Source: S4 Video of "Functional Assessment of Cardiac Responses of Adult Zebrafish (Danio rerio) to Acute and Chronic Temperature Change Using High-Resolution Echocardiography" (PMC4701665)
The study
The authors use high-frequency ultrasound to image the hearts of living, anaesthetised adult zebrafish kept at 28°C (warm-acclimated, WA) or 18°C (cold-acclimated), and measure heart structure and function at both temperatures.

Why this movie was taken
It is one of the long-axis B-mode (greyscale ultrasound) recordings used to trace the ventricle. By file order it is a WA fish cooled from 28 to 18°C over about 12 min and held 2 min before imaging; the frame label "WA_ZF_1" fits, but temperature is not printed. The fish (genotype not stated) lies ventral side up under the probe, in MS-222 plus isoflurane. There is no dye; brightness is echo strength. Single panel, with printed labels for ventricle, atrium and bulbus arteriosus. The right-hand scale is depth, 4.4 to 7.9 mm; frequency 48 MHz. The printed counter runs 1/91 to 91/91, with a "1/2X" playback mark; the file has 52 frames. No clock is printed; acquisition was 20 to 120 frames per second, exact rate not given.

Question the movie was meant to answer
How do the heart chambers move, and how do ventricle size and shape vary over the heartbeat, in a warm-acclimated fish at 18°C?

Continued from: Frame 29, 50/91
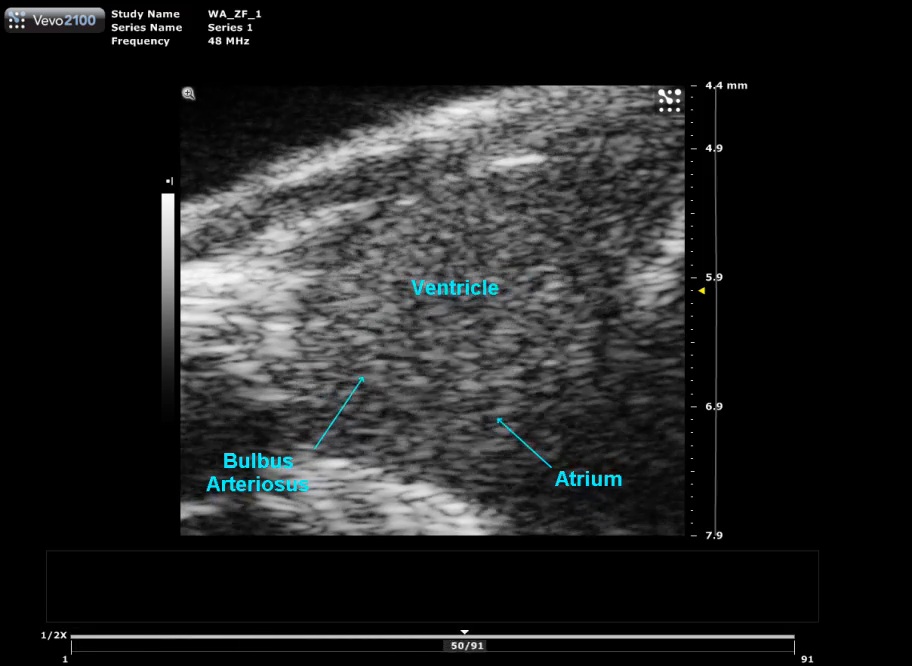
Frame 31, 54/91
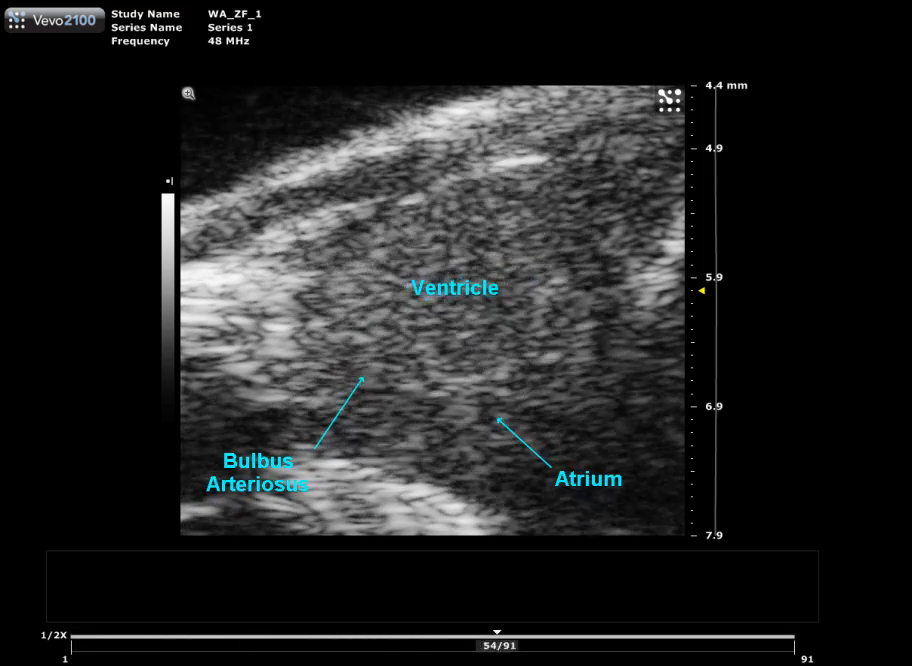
The ventricle pauses at its fullest, turning from filling toward contraction. Its walls barely move: the shoulder and tail-facing wall stay within about 0.01 mm, the deep edge near the outflow sinks a last 0.02 to 0.03 mm, and the streaks at the atrioventricular junction start back ventrally by about 0.01 mm. The speckle inside, and beside the outflow, holds together again, so blood is nearly still.

The bright streaks gathered along the deep edge near 6.7 to 6.8 mm now stand out. They lie where inflow crosses in a colour-flow recording of a fish with the same label, so they probably come from the atrioventricular junction, seen more clearly as the flow across it stops. The tissue beyond darkens somewhat, as it might in an atrium that has just given up blood.

This is the best estimate of end-diastole. The bulbus does not widen and no outflow is evident. If counts are acquired frames, 0.44 to 2.65 s has passed.

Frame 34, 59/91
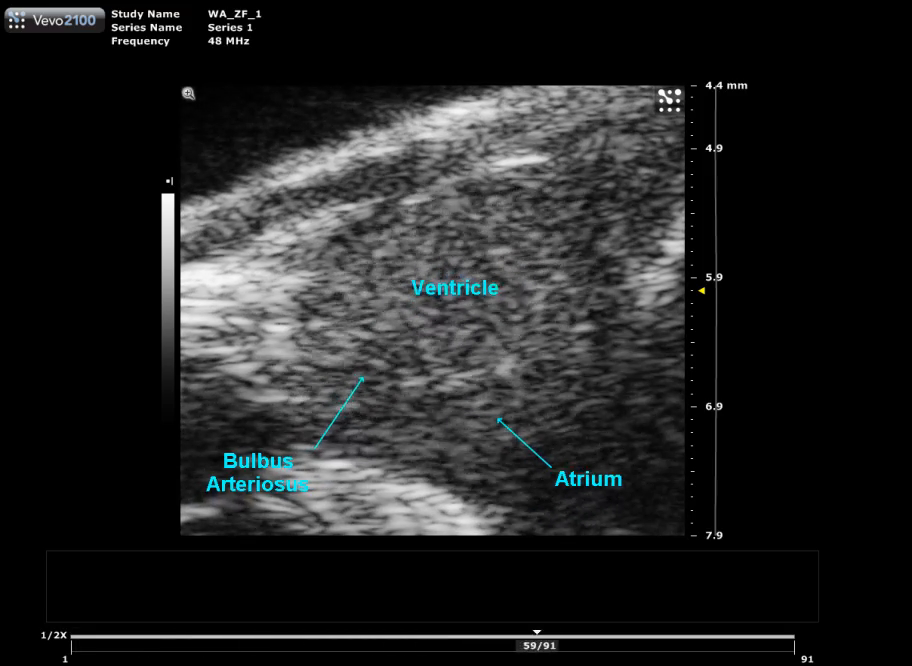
The ventricle begins to contract. From 54/91 to 59/91 its deep edge moves ventrally by about 0.03 to 0.04 mm, its tail-facing wall rises by about the same, and its shoulder draws inward by about 0.02 mm. In zebrafish the atrioventricular junction moves ventrally in systole (PMC5278526), as it does here. The bright patch on the deep edge travels with this motion, so it is solid tissue of the junction or wall. No leaflet can be seen to close.

Ejection probably starts at the same time. Beside the bulbus, speckle that held together up to 56/91 is suddenly replaced from 56/91 to 58/91, while the tissue further toward the head keeps its pattern. Blood running from the ventricle into the outflow would do this. The bulbar wall is not outlined, so its stretch cannot be measured.

The tissue at the tip of the head-side line darkens as the shoulder starts to leave it. Shortening myocytes explain the shared inward motion best.

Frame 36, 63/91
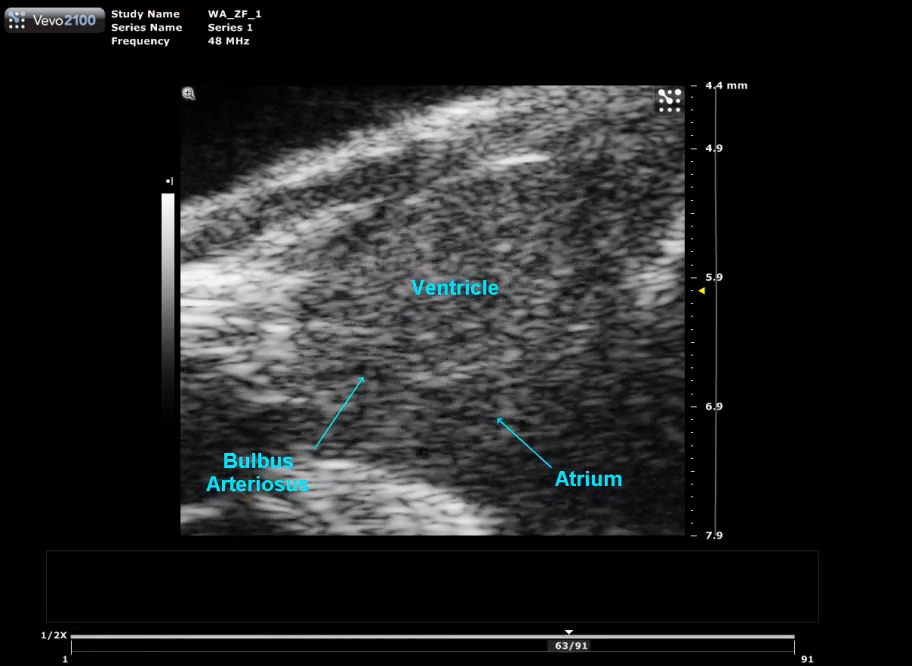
The ventricle is contracting steadily. In four counts its deep edge moves another 0.07 mm ventrally, its tail-facing wall about 0.04 mm, and its shoulder about 0.03 mm tailward, while the ventral body wall stays put. The inward movement from several sides is that of shortening muscle; a roll through the image plane would not draw them all in together.

The darkening under the head-side tissue line fits this: the shoulder withdraws and weakly echoing space opens beside it. The bright patch on the deep edge breaks up because the tissue there is moving and its speckle is being renewed, not because the structure has gone.

Speckle beside the bulbus keeps being replaced quickly, so blood is probably still leaving the ventricle. Atrial speckle is also renewed fast and the region darkens, perhaps as the junction is pulled ventrally and the atrium stretches, but no atrial wall is outlined to confirm filling.

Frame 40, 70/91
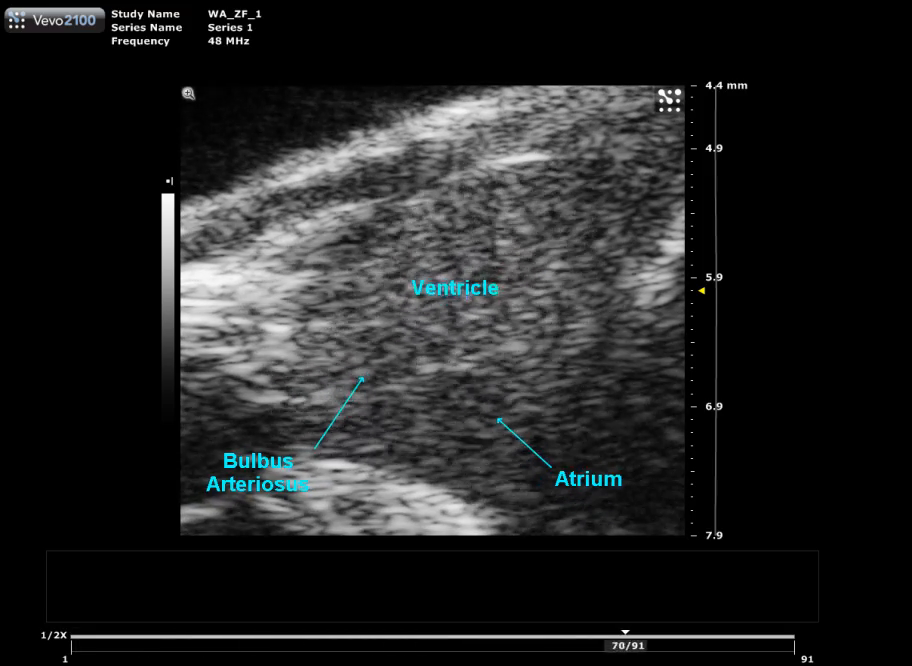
The ventricle is in mid-contraction. Its deep edge has moved a further 0.08 mm ventrally since 63/91, to about 6.6 mm and roughly 0.2 mm from its fullest position. The tail-facing wall has risen another 0.05 mm and the shoulder has come in by about 0.06 mm. The row of bright streaks between bulbus and atrium moves as one piece while the speckle above it is replaced, so it is solid tissue, most likely the atrioventricular junction being drawn toward the body wall by shortening myocytes.

The darker tissue just beyond the streaks is the atrial side, now more clearly set off. Pulling the junction ventrally should enlarge the atrium and help draw venous blood in, though this is not seen directly.

Beside the bulbus the speckle is still renewed at almost every count, in keeping with continued outflow; the bulbar wall cannot be followed. If counts are acquired frames, about 0.6 to 3.5 s has passed.

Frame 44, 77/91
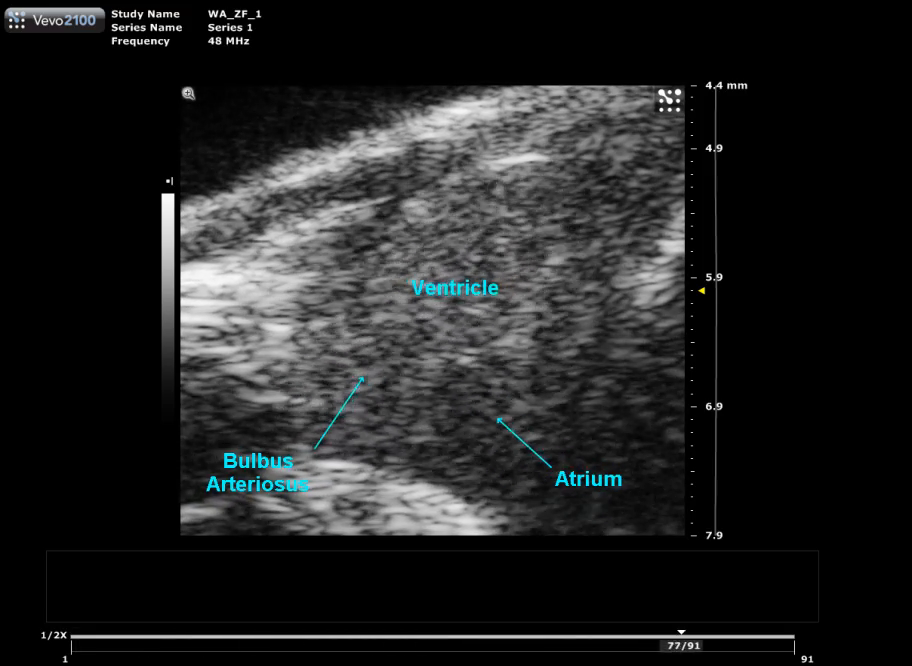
The ventricle is nearing the end of its contraction. Its deep edge still moves ventrally, but by only about 0.05 mm in seven counts, bringing the total to about 0.25 mm. The tail-facing wall and the shoulder follow by about 0.02 to 0.03 mm. Darker tissue shows on both sides because the chamber is narrower: under the tapering line on the head side, and beyond the tail-facing wall.

A small rounded patch near the tip of the tissue line, at about 5.35 mm, persists from 74/91 to 77/91. It moves with the shoulder, so it is probably trabecular muscle or wall.

Speckle beside the bulbus is still replaced at each count, so blood probably continues to leave, while speckle within the ventricle is steadier than in early contraction. Slowing walls with continuing outflow would suit late ejection. The bulbus, whose elastic wall should be storing part of this stroke, is too poorly outlined to show expansion.

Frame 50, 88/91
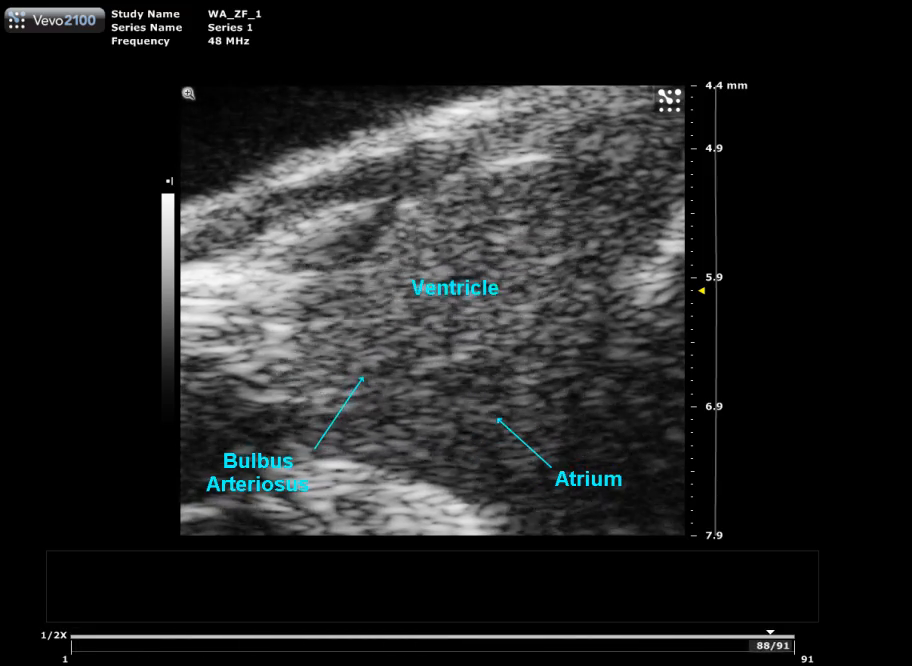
The ventricle reaches its smallest size and ejection ends. Its deep edge makes a last move ventrally, to about 0.27 mm from its fullest position, and stops by about 83/91. The dark gap at the tip of the head-side line is deepest from 79/91 to 84/91 and lengthens into a wedge down the shoulder by 86/91, probably pericardial fluid beside a fully drawn-in wall.

The outflow reports the change of phase. Speckle beside the bulbus is still replaced at each count up to about 81/91, then holds together from 83/91, as if blood there has almost stopped. Ventricular speckle becomes steadier too. From the calm before 56/91, outflow has lasted some 26 counts, 0.2 to 1.3 s if counts are acquired frames.

By 88/91 the shoulder has already crept about 0.02 mm back and the gap at the tip is filling, while the junction stays put. The wall at the shoulder thus seems to relax first, in a ventricle that has yet to refill.

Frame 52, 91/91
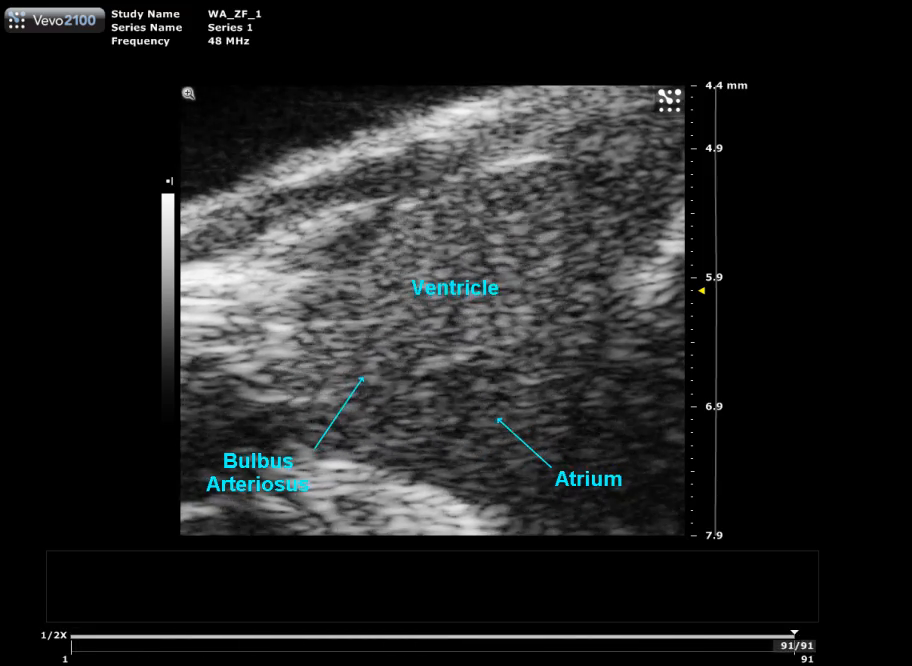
The ventricle starts to relax at its head-facing shoulder. The wall there moves back by about 0.02 mm in three counts, and the dark wedge beside it, already filling at its tip by 88/91, is further reduced by 91/91. The tail-facing wall also eases back, by about 0.02 mm. The deep edge near 6.45 to 6.5 mm does not move, so the atrioventricular junction is not yet being pushed away and there is little sign of refilling: this looks like the change of shape that begins relaxation. The head-side tissue is beginning to rise again as well.

The heart has come full circle. Even the fine pattern in the ventricle and at the junction now best matches that of 4/91 to 6/91, and a lag of about 86 counts fits 88/91 to 91/91 in turn. One beat therefore takes about 86 counts, 0.7 to 4.3 s (84 to 14 beats per minute) over the possible frame rates. Without the true rate, cooling's effect on the beat cannot be measured.

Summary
The movie covers slightly more than one heartbeat, about 86 counts long. Ventricular muscle relaxes first: the head-facing shoulder moves back and the cleft beside it closes by about 15/91. The chamber then fills slowly until about 40/91, its deep edge creeping about 0.07 mm dorsally. From 40/91 to 50/91 it fills fast, probably by atrial contraction: speckle is scrambled from atrium to ventricle and all tracked walls except the ventral one move outward. It is fullest near 50/91 to 54/91. Contraction then draws the atrioventricular junction about 0.27 mm ventrally and pulls in the shoulder and tail-facing wall, while speckle by the bulbus is scrambled from about 56/91 to 82/91, as outflow should do. The ventricle is smallest near 83/91 to 86/91, and by 91/91 it is relaxing and resembles 4/91 to 6/91.

Separately, head-side tissue rises about 0.1 mm, peaking near 18/91, then sinks back slowly.

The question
The movie answers it in part. The chamber shortens from junction to ventral wall by about 0.25 mm, roughly 15% of its depth. It also narrows from head to tail, by something between 0.15 and 0.35 mm; that figure is less certain because the speckle is renewed so fast. Rapid filling takes about 10 counts, ejection about 26, and relaxation with slow filling most of the rest. The order agrees with companion recordings of warm-acclimated fish at 18°C: colour flow in a fish of the same label shows weak early inflow, strong late inflow, then outflow, and another fish repeats the same wall sequence three times. In zebrafish generally, the junction moves ventrally in systole and filling relies on atrial contraction (PMC5278526). Area and stroke volume still cannot be read safely, because muscle and blood echo alike, and the atrial and bulbar walls are not resolved. The beat lasts 0.7 to 4.3 s depending on frame rate, so no effect of cooling can be judged.

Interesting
First, most of the dorsal movement of the junction comes in the ten counts of rapid filling and not in the long slow phase. A ventricle at 18°C may therefore still lean on its atrium despite ample time to fill. Confidence is moderate: the atrial wall is unseen. Pulsed Doppler at the valve in the same fish at both temperatures would test it.

Second, the head-side shift is probably gill ventilation. In the colour-flow companion it recurs every 28 to 29 frames while blood flow recurs every 25, so the two rhythms drift apart, and in another fish the heart beats with almost no such shift. In this movie both happen to recur after about 86 counts, so one cycle alone could not separate them. Confidence is fairly high that it is not driven by the beat, lower for ventilation as the cause; opercular recording would settle it. It also drags the heart about 0.1 mm tailward, which could bias traced borders.

Third, the shoulder relaxes before the junction moves, so relaxation may begin as a change of shape before inflow. Confidence is low, since the plane may slip; two-plane imaging with simultaneous ECG would test it.

